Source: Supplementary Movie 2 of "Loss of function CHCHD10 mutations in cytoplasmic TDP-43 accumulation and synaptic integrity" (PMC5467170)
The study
The authors ask what the mitochondrial protein CHCHD10, which is mutated in some families with frontotemporal dementia and amyotrophic lateral sclerosis, normally does. They use C. elegans, cultured cells, mouse neurons and mouse brain. har-1 is the closest worm relative of CHCHD10.

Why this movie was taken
It is part of the basic description of how worms lacking har-1 move. It shows har-1 knockout worms (har-1(gk3124), strain VC3169) swimming in liquid; Supplementary Movie 1 is the matching film of wild-type N2 worms. By the methods, age-matched day-3 adults are put in M9 buffer at room temperature and recorded for 1 min, starting 2 min after entering the liquid; the study also tests heat-exposed worms, and the caption does not give the temperature for this film. Single panel, greyscale transmitted light, with no fluorescent marker. There is no printed clock, label or scale bar; the frame interval and playback speed are not stated, and it is unsure whether the file covers the full minute.

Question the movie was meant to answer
How do worms without har-1 move in liquid, in the pattern of their body bending and the postures they take?

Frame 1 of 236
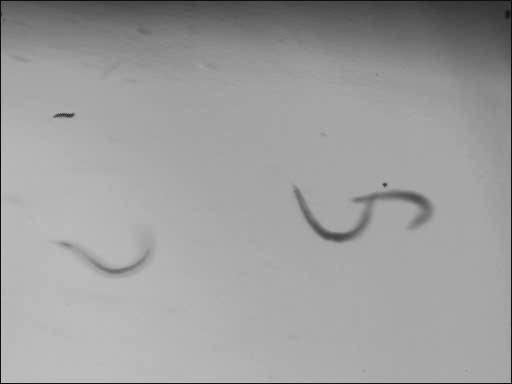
Three adult worms lacking har-1 are suspended in buffer, and each is held in a bend that its body-wall muscle has to power. In C. elegans, muscle rows run along the dorsal and ventral sides. Cholinergic motor neurons contract one side while GABAergic neurons relax the other, and stretch feedback helps pass the bend along the body. In liquid, wild-type worms alternate shallow C-shaped bends to either side, roughly one to two full cycles per second. This thrashing needs sustained ATP in nerve and muscle, so loss of a mitochondrial protein could slow it, weaken it or disturb its coordination. The film tests whether the mutants keep that regular alternation.

At this moment the mutants can clearly bend. One worm forms a deep, smooth U. Its neighbour, whose tapered end overlaps it, is nearly straight along much of its length but hooked sharply at the other end. The third, lying apart, has a gentle curve with a slight counter-bend at one end, and its opposite end is smeared, so that end is probably swinging during the exposure. These postures also fit normal swim strokes caught at different phases, so one frame cannot reveal a defect; rhythm and the return stroke must be followed.

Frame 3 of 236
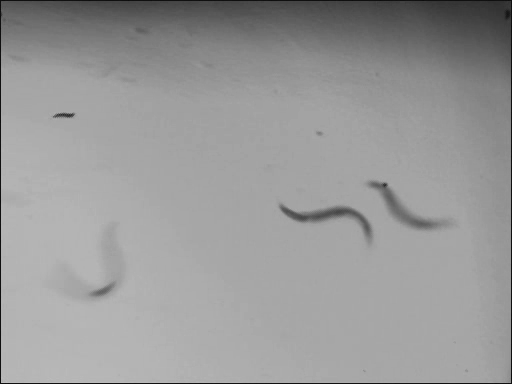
Motor circuits in all three mutants are still driving strokes, and in the two neighbouring worms the bend reverses from one end of the body to the other rather than everywhere at once. The worm that was a deep U has switched to the opposite bend at the end nearest its neighbour, while its far end keeps the old curvature, leaving an S. The hooked worm's bend has shifted toward its tapered end as the formerly hooked end swings out into an opposite curve. Contraction is therefore probably passing along the muscle rows as a wave, with the leading end likely the head, though anatomy does not confirm this here.

The third worm has lost its counter-bend and closed into a U, both arms blurred around a sharper midbody, so its ends are probably sweeping fast. The S shapes suit a normal bend transition, so alternation and propagation survive without har-1. Stroke rate cannot be judged without the frame interval.

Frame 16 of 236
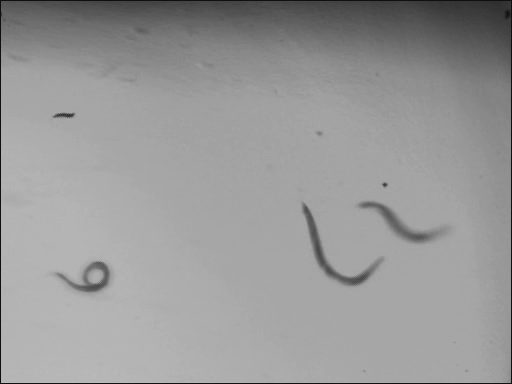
The third worm has dropped out of alternation and locked into a coil, while its two neighbours keep a regular swim rhythm. It first completed a stroke, reversing from the U through an S into the opposite arch, then nearly straightened. As the next bend began at its leading end, the body kept curling to the same side until that end closed a loop, leaving the thinner, probably tail end outside. It stays closed while each neighbour passes through over half a cycle. One side's muscles are probably staying contracted because the switch to the other side failed, perhaps through disturbed motor-neuron timing. A voluntary curl is also possible, since swimming C. elegans are known to stop at times and curl into an O or 6 shape (PMC4102393).

The left-hand neighbour repeats its postures about every eight frames and the right-hand one about every six. In both, bends travel toward the tapered end, which supports head-to-tail swimming. Losing har-1 therefore does not abolish the rhythm; whether coiling is abnormally frequent needs the wild-type comparison.

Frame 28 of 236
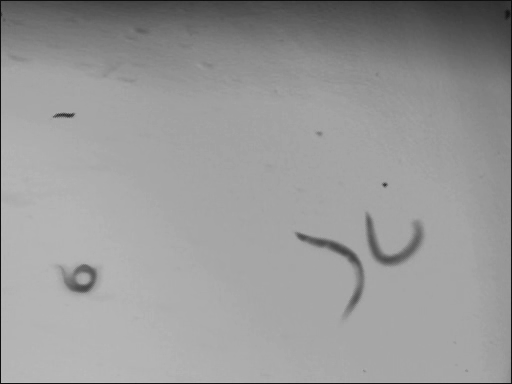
The coiled mutant is winding tighter instead of releasing, so its one-sided contraction is sustained rather than a single deep stroke. The loop takes in more of the posterior body, leaving only a short, probably tail stub outside. The bend is probably still spreading tailward, while the leading end starts no opposite bend to follow it. ATP shortage alone explains this poorly, since muscle must keep working to hold the curl. Failed dorsal–ventral switching is more likely, though a voluntary curl or the loop physically trapping the head remains possible.

Meanwhile, its neighbours keep alternating: the left one completes about one and a half cycles of its usual eight frames, each new bend starting at the end away from its pointed tip. The right one also reverses fully, from U to arch and back, but has slowed to about nine to ten frames per cycle. Loss of har-1 thus leaves the swim rhythm working in two worms beside one in prolonged coiling.

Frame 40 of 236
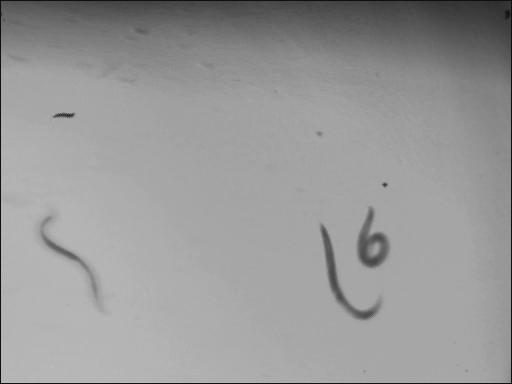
Coiling in the har-1 mutants proves reversible, and it now appears in a second worm. The third worm's coil, held for about three of its neighbours' cycles, opens as its leading end slides out and straightens. By now that end bends the opposite way while the old curl survives only as a hook at the probable tail. The coil therefore seems to leave as a tailward wave once the switch of sides is restored, which argues against permanent muscle rigidity or lasting entrapment.

Meanwhile the right-hand worm turns its U into a coil: its leading end keeps curling inward over about a full stroke period while the tail stays nearly straight. The motor circuit is probably prolonging drive to one side, an intermittent timing failure. Cholinergic faults are one candidate, since the unc-17(e245) mutant is a strong coiler (PMC8664489). Weak GABAergic inhibition alone fits less well, because worms lacking it are known to undulate slowly and shrink (PMC7986531). The middle worm still alternates every eight frames, so the rhythm generator can work well without har-1.

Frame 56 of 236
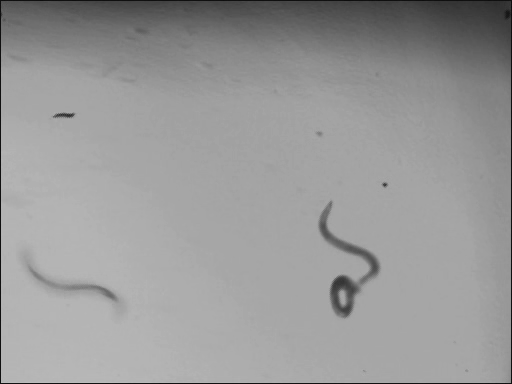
Coiling has now appeared in all three har-1 mutants, and each takes its own course, so the fault looks intermittent rather than fixed to one animal. The middle worm, which was alternating until now, closes its stroke into a U and holds it for roughly a normal cycle. Its free end then curls inward, and the body winds into a tight ring. It was already failing to reverse before it visibly overlapped its neighbour, so prolonged drive to one side probably came first, although contact may have reinforced the curl.

The right-hand worm's coil persists for at least a cycle, then loosens quickly and opens into an S. Its lower end overlaps the middle worm, so which end led is uncertain. The isolated worm, the first to coil, again repeats its U and S shapes about every eight frames. Its rhythm circuit and muscle have therefore recovered, which argues against lasting energy exhaustion. Whether wild-type worms coil this often remains untested here.

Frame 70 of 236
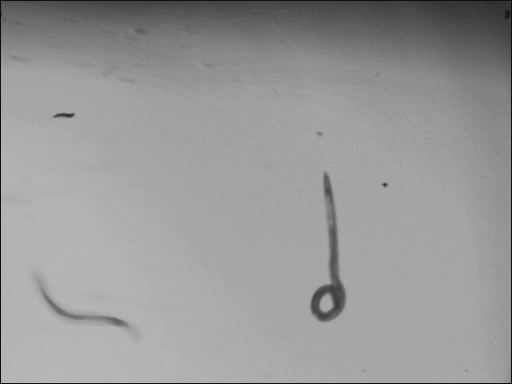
The middle har-1 mutant keeps its coil for nearly two of the isolated worm's stroke cycles, holding a closed ring with only a short stub, probably tail, outside. The ring stays shut even when its neighbour swings visibly clear, so continuous contact is not needed to maintain it. Sustained drive to one side's muscles, with no switch, remains the likelier cause, though the body could still be self-trapped.

The right-hand worm, once uncoiled, resumes alternation, but its bends form at the upper end and pass down toward the ring. That upper end was the stub left outside its coil, and before coiling its bends ran toward that tapered end. The upper end is therefore probably the tail, and the worm has probably come out of its coil swimming backward, although the ends could have been confused in the overlap. It then straightens and stays nearly straight over the last few frames, its lower end overlapping the ring. Its drive may have paused, or contact may be damping the stroke.

The isolated worm repeats its postures about every seven frames, slightly faster than before, so its motor circuit and muscle still sustain regular swimming after coiling. The fault looks episodic, not a steady loss of power.

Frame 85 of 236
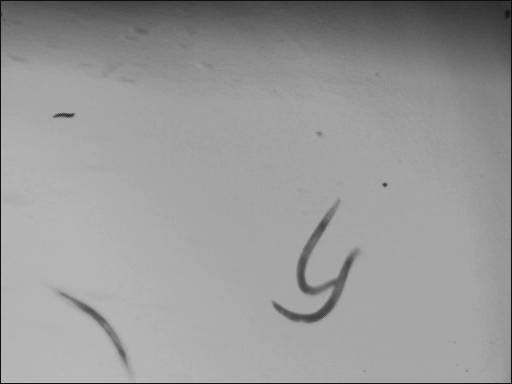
The middle har-1 mutant now ends its coil, restoring side-switching, but the first switch looks incomplete. One end, probably the head, slides out of the ring and within a few frames bends to the opposite side, while the old curl shrinks to a hook at the other end. As in the first worm, release therefore starts at the leading end. The counter-bend then fades without visibly reaching the tail, and the body settles into a broad U on the side it had coiled toward. Drive may still favour that side, though a normal return stroke could look similar.

The right-hand worm stays nearly straight as the ring begins to open, then swings into a deep arch and reverses into a hook that forms at its lower end. Its bends now seem to start at that end, opposite to their direction just after its coil, so the still spell may be the pause between backward and forward swimming. It does this with its lower end still overlapping its neighbour, so contact alone did not prevent bending.

The isolated worm goes from a clear arch to mostly shallow postures, and its next arch appears late. Its drive may have briefly weakened, although bending out of the focal plane could hide strokes.

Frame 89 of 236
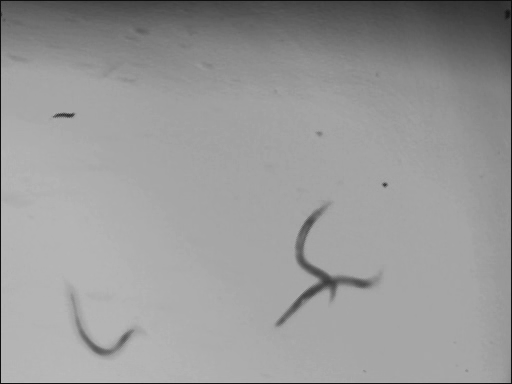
The middle har-1 mutant now completes the switch of sides that faltered after its coil, so its motor circuit has probably regained normal alternation. Its free end, farther from the isolated worm and probably the head, bends over to the opposite side, turning the U into an S. The new curvature then moves along the body while the old bend straightens out toward the other end. The head is already flicking back as the next stroke begins. This full return stroke weakens my suggestion that drive still favoured the coiling side.

The isolated worm also reverses from arch to deep U in four frames, about half its earlier cycle, with the bend starting at its lower end. Its shallow spell was therefore brief, and its muscle can still power large strokes.

The right-hand worm lags: its main bend stays on one side and only begins to open, while its lower end emerges beyond its neighbour, hooked the opposite way. Delayed switching is possible, but drag from the overlapping neighbour could also slow it.

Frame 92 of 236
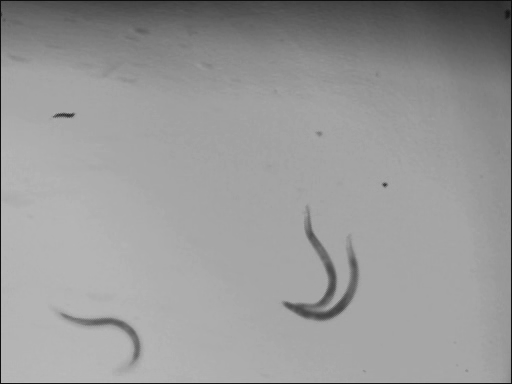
The right-hand har-1 mutant now completes the side switch that was lagging, and its bends run opposite to the way they ran just after its coil. A new bend grows from the lower, overlapping end into the midbody, while the old bend shrinks toward the thin upper end. The wave is running upward, toward the end that trailed before it coiled, so the worm has probably gone back to swimming forward with the lower end as its head. Its neighbour sweeping past could also have moved the lower end passively.

The middle worm carries its new bend from the free end into the midbody, going from S to broad U in three frames. The two bodies now lie nested with matching curvature. Crowded swimming worms have been reported to synchronise through contact, which may be helping here.

The isolated worm passes from U through S to an arch led by its lower end, on its usual schedule. No worm is coiled, which again suggests episodic switching faults, not lasting loss of power.

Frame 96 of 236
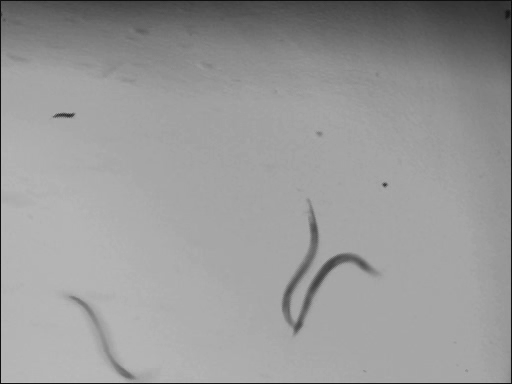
The right-hand har-1 mutant starts another side switch from its lower end. A bend opposite to the existing one forms there and enlarges, while the old bend shifts toward the thin, translucent upper end, leaving an S. With two successive bends travelling upward, the lower end remains the likelier head and the thin end the tail, although backward bending, or pulling by the neighbour its tip keeps touching, remains possible.

The middle worm reverses over the same four frames. Its free end flicks across first, then the new arch deepens while the rest of the body straightens. Bends therefore run along these two worms in opposite directions and their matching curvature is already gone, which weakens my suggestion of contact synchrony.

The isolated worm's lower end also leads its change from arch to S. Side-switching is working in all three without har-1, and none is coiled.

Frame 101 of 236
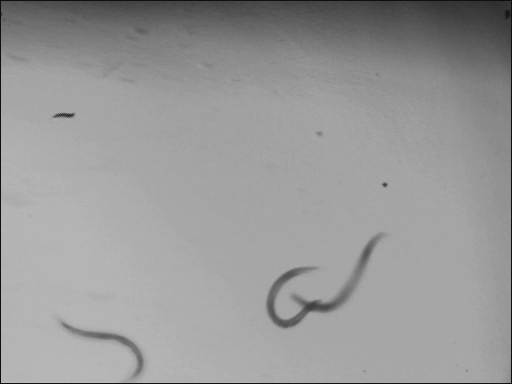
The har-1 mutant with the thin, translucent tip (the "right-hand" worm, now nearer the isolated animal) completes its side switch, turning from S into a deep C. The bend that started at its lower end spreads until the thin end also curves to that side. A third successive bend running this way strengthens the reading that the lower end is the head. The C keeps deepening, with no clear opposite bend yet behind it. This could be the start of another coil, but it has lasted only about a normal half-stroke, and the probable head crosses its neighbour's tail, which may delay the return.

That neighbour, the "middle" worm, stays on rhythm despite the same contact. Its free end flicks over, the new bend travels toward the overlapped tail, and the free end starts the next reversal about four frames later.

The isolated worm goes from S through U to arch, led by its lower end, in similar time. Both therefore keep a cycle of about eight frames, so timing and propagation still work without har-1.

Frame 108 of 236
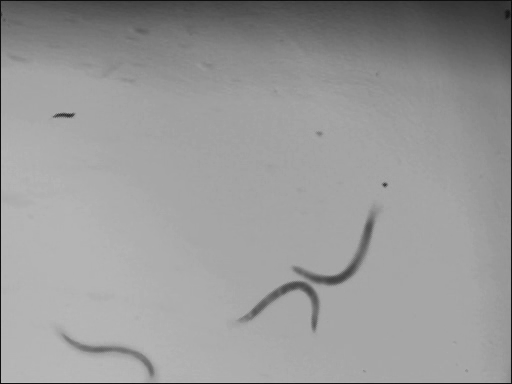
The har-1 mutant with the thin tip releases its deep C rather than coiling, so its motor circuit has switched sides after a long hold. Its lower end begins to curve the opposite way while still crossing its neighbour's tail, so contact did not block the start of the switch. The new bend then enlarges into the midbody, while the old one moves toward the thin end and fades, leaving the opposite arch. This fourth bend running the same way further supports the lower end as the head.

Its rhythm is slow, though: C to opposite arch takes seven frames, about a full cycle for the others. The two bodies separate only briefly before the neighbour's tail meets the arch again, so drag may explain much of the delay. Delayed side-switching is also plausible, since the arch shows no clear counter-bend even after that short gap.

Both companions return close to their starting postures, each bend led by its probable head. The three worms therefore differ in timing, while wave propagation survives in all of them without har-1.

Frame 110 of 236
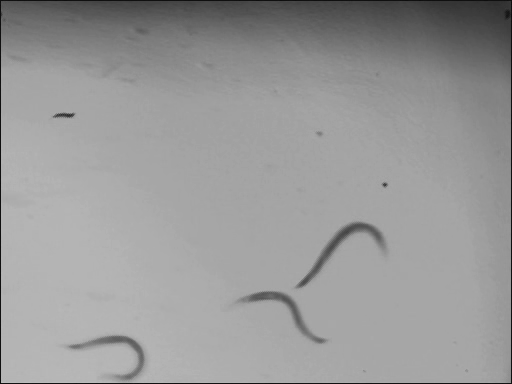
The har-1 mutant with the translucent tip has now switched sides, so the hold in its arch was a short delay and not a developing coil. Its arch first flattens as the neighbour's tail sweeps across it. Once the two are clear, the arch has moved toward the translucent end and an opposite bend has formed at the other end, leaving an S. This is another bend running the same way, which again supports that other end as the head. Its motor circuit probably triggered the switch, though the sweeping tail could have helped straighten the body.

The middle worm reverses quickly: its free end flicks over and, within two frames, the front half goes from a U to a deep arch while the tail half straightens. Contact therefore did not stop its stroke, and its muscle still bends forcefully.

The isolated worm's lower end curls further, turning its S into a hook. That is still within a normal stroke. No worm is coiled.

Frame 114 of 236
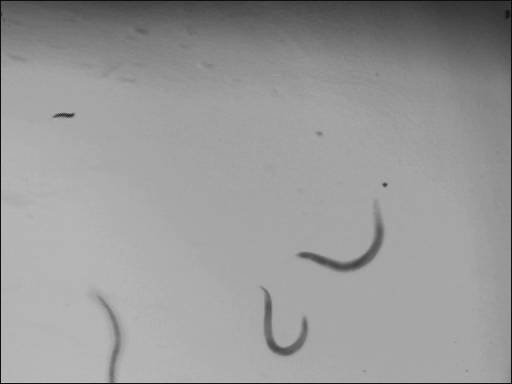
The har-1 mutants differ in how fast they switch sides, and the thin-tipped worm stays slow with no neighbour touching it. Its leading bend deepens over four frames from an S into a hook, while the old bend shrinks to a small crook at the translucent tip, so the wave still runs toward the probable tail. The bodies stay separated, so contact drag cannot explain this slow stroke. Its motor circuit is probably slow to switch sides, though weaker muscle output is possible. The probable head keeps curling inward without a counter-bend, which could be a deep stroke or the start of another coil.

The middle worm provides the contrast: its free end flicks over, the body passes through an S, and the arch becomes a U within about three frames. Its dorsal–ventral switching is fast and forceful.

The isolated worm opens its hook. Its lower end swings out first, then its upper half sweeps round late. The probable head has now left the field, so its next bend cannot be judged.

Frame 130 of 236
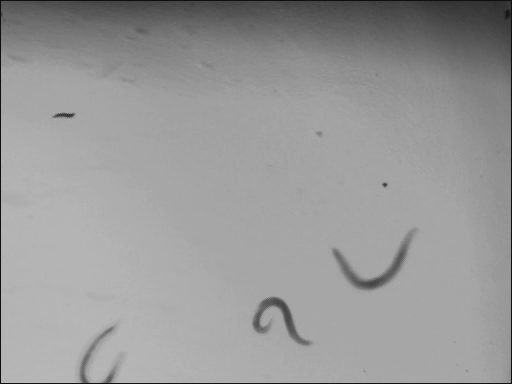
The thin-tipped har-1 mutant switches sides without coiling, but its rhythm runs at about half the speed of the middle worm's. Its hook first closes into a U, then its probable head flicks across, and the opposite bend spreads into an arch. The next head reversal comes about eight frames later, so a full cycle takes roughly 16 frames. Bodies are mostly clear of each other, so slow dorsal–ventral switching remains likelier than contact drag. The old arch runs into the translucent end and tightens there into a curl while the head half has already bent the other way. This is unlike the earlier head-led coils: posterior muscle may be relaxing late, though a strong tail stroke is possible.

The middle worm passes through U, S and arch twice at eight frames per cycle, led by its free end, so fast, repeatable alternation persists without har-1.

The isolated worm's lower end hooks to one side, then reappears curled to the other. It still reverses, but its partial exit hides its timing.

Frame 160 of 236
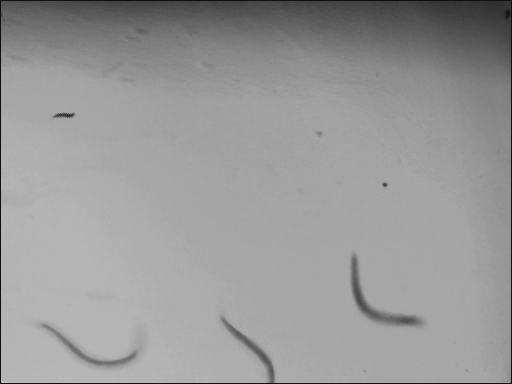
Coiling returns in the isolated har-1 mutant, the first worm to coil, so recovery of its rhythm did not end its liability to lose side-switching. Its body closes from a C into a ring with a short stub outside and holds it for about 17 frames, over two of the middle worm's cycles. The end lying against the ring then swings out first, and the body opens into a shallow S and bends again. Sustained one-sided motor drive remains the likeliest cause. It touches no neighbour, so contact did not start this coil, and its reversibility again argues against muscle rigidity or energy exhaustion.

The thin-tipped worm's curl winds into a ring for a little over one such cycle, then unrolls. The worm at once swims regularly, now at about six to seven frames per cycle instead of sixteen. Each new bend starts at the end that stayed outside the ring and passes toward the end that was curled. The curled end is therefore probably the tail, so this was a posterior coil unlike the earlier ones. The quick recovery shows that the slow strokes were a passing state, not weak muscle.

The middle worm keeps its cycle of about seven and a half frames throughout. Without har-1, regular swimming and coiling therefore still coexist, with faults that come and go within an animal.

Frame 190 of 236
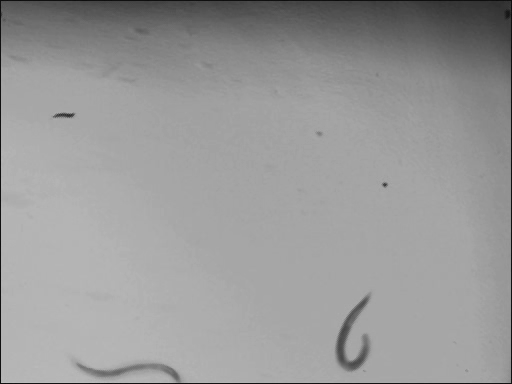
Side-switching still works in the har-1 mutants for most of this interval, but the middle worm, now lying apart from the others, ends in a tightening one-sided bend. It first swims through about three more cycles of seven to nine frames. Each new bend forms at its lower end and passes up toward the tapered upper tip, as in its earlier strokes, so the lower end is probably the head. Then the pattern breaks. The lower end hooks and, over about eight frames, curls further to the same side instead of reversing, while the tail half stays almost straight. That is a full cycle at its usual pace, so one-sided drive is probably lasting too long, although a voluntary deep turn is possible. It touches no neighbour, so contact did not start this bend.

The leftmost worm goes on alternating between U and arch, and the thin-tipped worm between them keeps reversing quickly until it leaves the field. Their rhythm therefore survives while the middle worm stalls. All three shift the same way, so flow may contribute alongside swimming.

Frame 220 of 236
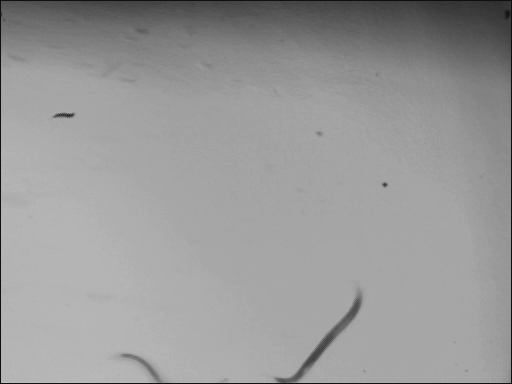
The middle har-1 mutant, lying apart, does go from its deep one-sided bend into a full coil, so its motor circuit again failed to switch sides on time. Its lower end, probably the head, keeps curling inward and closes a ring within five frames, then the body winds tighter until almost no tail stub is left outside. The ring holds for nearly 20 frames, about two and a half of its usual strokes, with no neighbour touching it.

Release is quick. One end swings out nearly straight while a hook remains at the other. The hook keeps the turning sense of the coil as read from the tail, so the freed end is probably the head that led the curl, and the old bend survives at the tail as in earlier releases. A shallow counter-bend forms behind the freed end but fades, and the head then curves back to the coiling side, so this first switch looks incomplete, as it did after this worm's earlier coil.

The leftmost worm, partly out of the field, alternates between U and arch throughout, so one mutant keeps its rhythm while another stalls. Repeated, reversible coiling again favours intermittent timing faults over muscle failure.

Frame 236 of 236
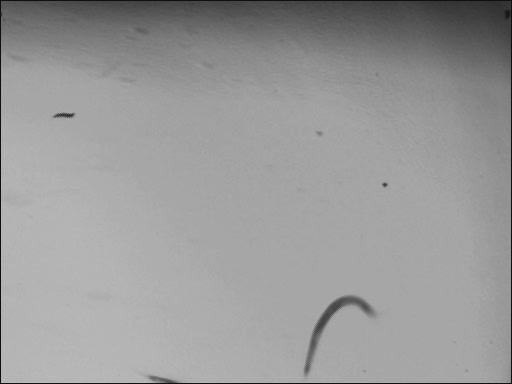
The har-1 mutant that had just uncoiled returns at once to full, regular side-switching, so the coil left its motor circuit and muscle able to swim normally. Its upper end leads every stroke: the body closes into a C, that end flicks across to make an S, and the new bend spreads into the opposite arch. The sequence then repeats with each posture eight to nine frames later, close to its usual cycle. With repeated bends running away from the upper end toward the pointed lower tip, the upper end is probably the head. The head lay lower when the coil began, so the worm has turned end for end while curled, and the coil worked as a change of heading whether or not it was a fault.

The leftmost worm still reverses its visible part, but too little remains in view to time it.

Across the film, mutants without har-1 alternate rhythmically but repeatedly lapse into reversible coils. Intermittent failure of side-switching explains this better than steady energy loss. In the matching wild-type film, no fully visible worm closes a coil, although that too is a sample of only a few animals.

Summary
Swimming in C. elegans depends on motor neurons contracting body-wall muscle on one side while relaxing the other, then switching sides as the bend passes along the body. Times are frame numbers, because the real interval is unknown. Three har-1 mutants began by bending and reversing through S shapes (frames 1–16), and their regular cycles mostly took six to nine frames. Each of them also coiled twice: the isolated worm at about 13–37 and 134–151, the right-hand (thin-tipped) worm at about 32–53 and 130–139, and the middle worm at about 53–73 and 194–214. Most coils opened with the leading end first, the old bend surviving at the tail. The right-hand worm probably swam backward after its first coil (54–66), then forward. It took roughly 16 frames per cycle at 109–126, but only six to seven at 142–160, after its second coil. The middle worm resumed strokes of eight to nine frames by 236. Rhythm generation and muscle force therefore persist, while side-switching probably fails intermittently.

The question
The movie answers partly. Worms without har-1 still swim by alternating C-shaped bends through S-shaped transitions, as in the middle worm at 106–180 and again at 220–236. This pattern is interrupted by one-sided coils lasting roughly one to three normal cycles. Some coils occurred without a neighbour touching (134–151, 194–214), and every coil was reversible. The matching wild-type film differs in posture more than in rhythm: its worms cycle about every six to eight frames, and none that is fully visible closes a coil. Swimming C. elegans can however curl into O or 6 shapes, and wild-type worms do so more with age (PMC4102393), so coiling is probably an exaggerated normal behaviour, not a new one. The films cannot show stroke rate in real time, whether both share one frame interval, or whether heat contributed. Three animals, overlap and exits from view limit counting, and only rescue could tie coiling to har-1.

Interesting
First, full-sized strokes returned soon after coils (40–56, 142–160, 220–236). This suggests a reversible change of circuit state, not exhausted ATP. I am moderately confident. Calcium imaging of cholinergic and GABAergic motor neurons during coils, with ATP sensors and neuron- or muscle-specific har-1 rescue, would test it.

Second, the thin-tipped worm cycled at about half its neighbour's speed, partly while clear of contact (110–126), yet matched or beat it after uncoiling (142–160). Slowness was therefore a passing state and not a fixed weakness of its muscle. I am confident of the change but not of its cause, which could be slow side-switching or a deep-bending behaviour before a turn. Tracking many isolated mutants and wild-type worms, with a known frame interval, would show how often this happens.

Third, that worm's translucent end curled up after its other half had reversed (by 130), and later bends ran toward this end, so it was probably the tail. Posterior muscle may have relaxed late, making a tail-end coil unlike the others. My confidence is moderate. Higher magnification showing the pharynx, curvature maps and muscle calcium imaging would decide.

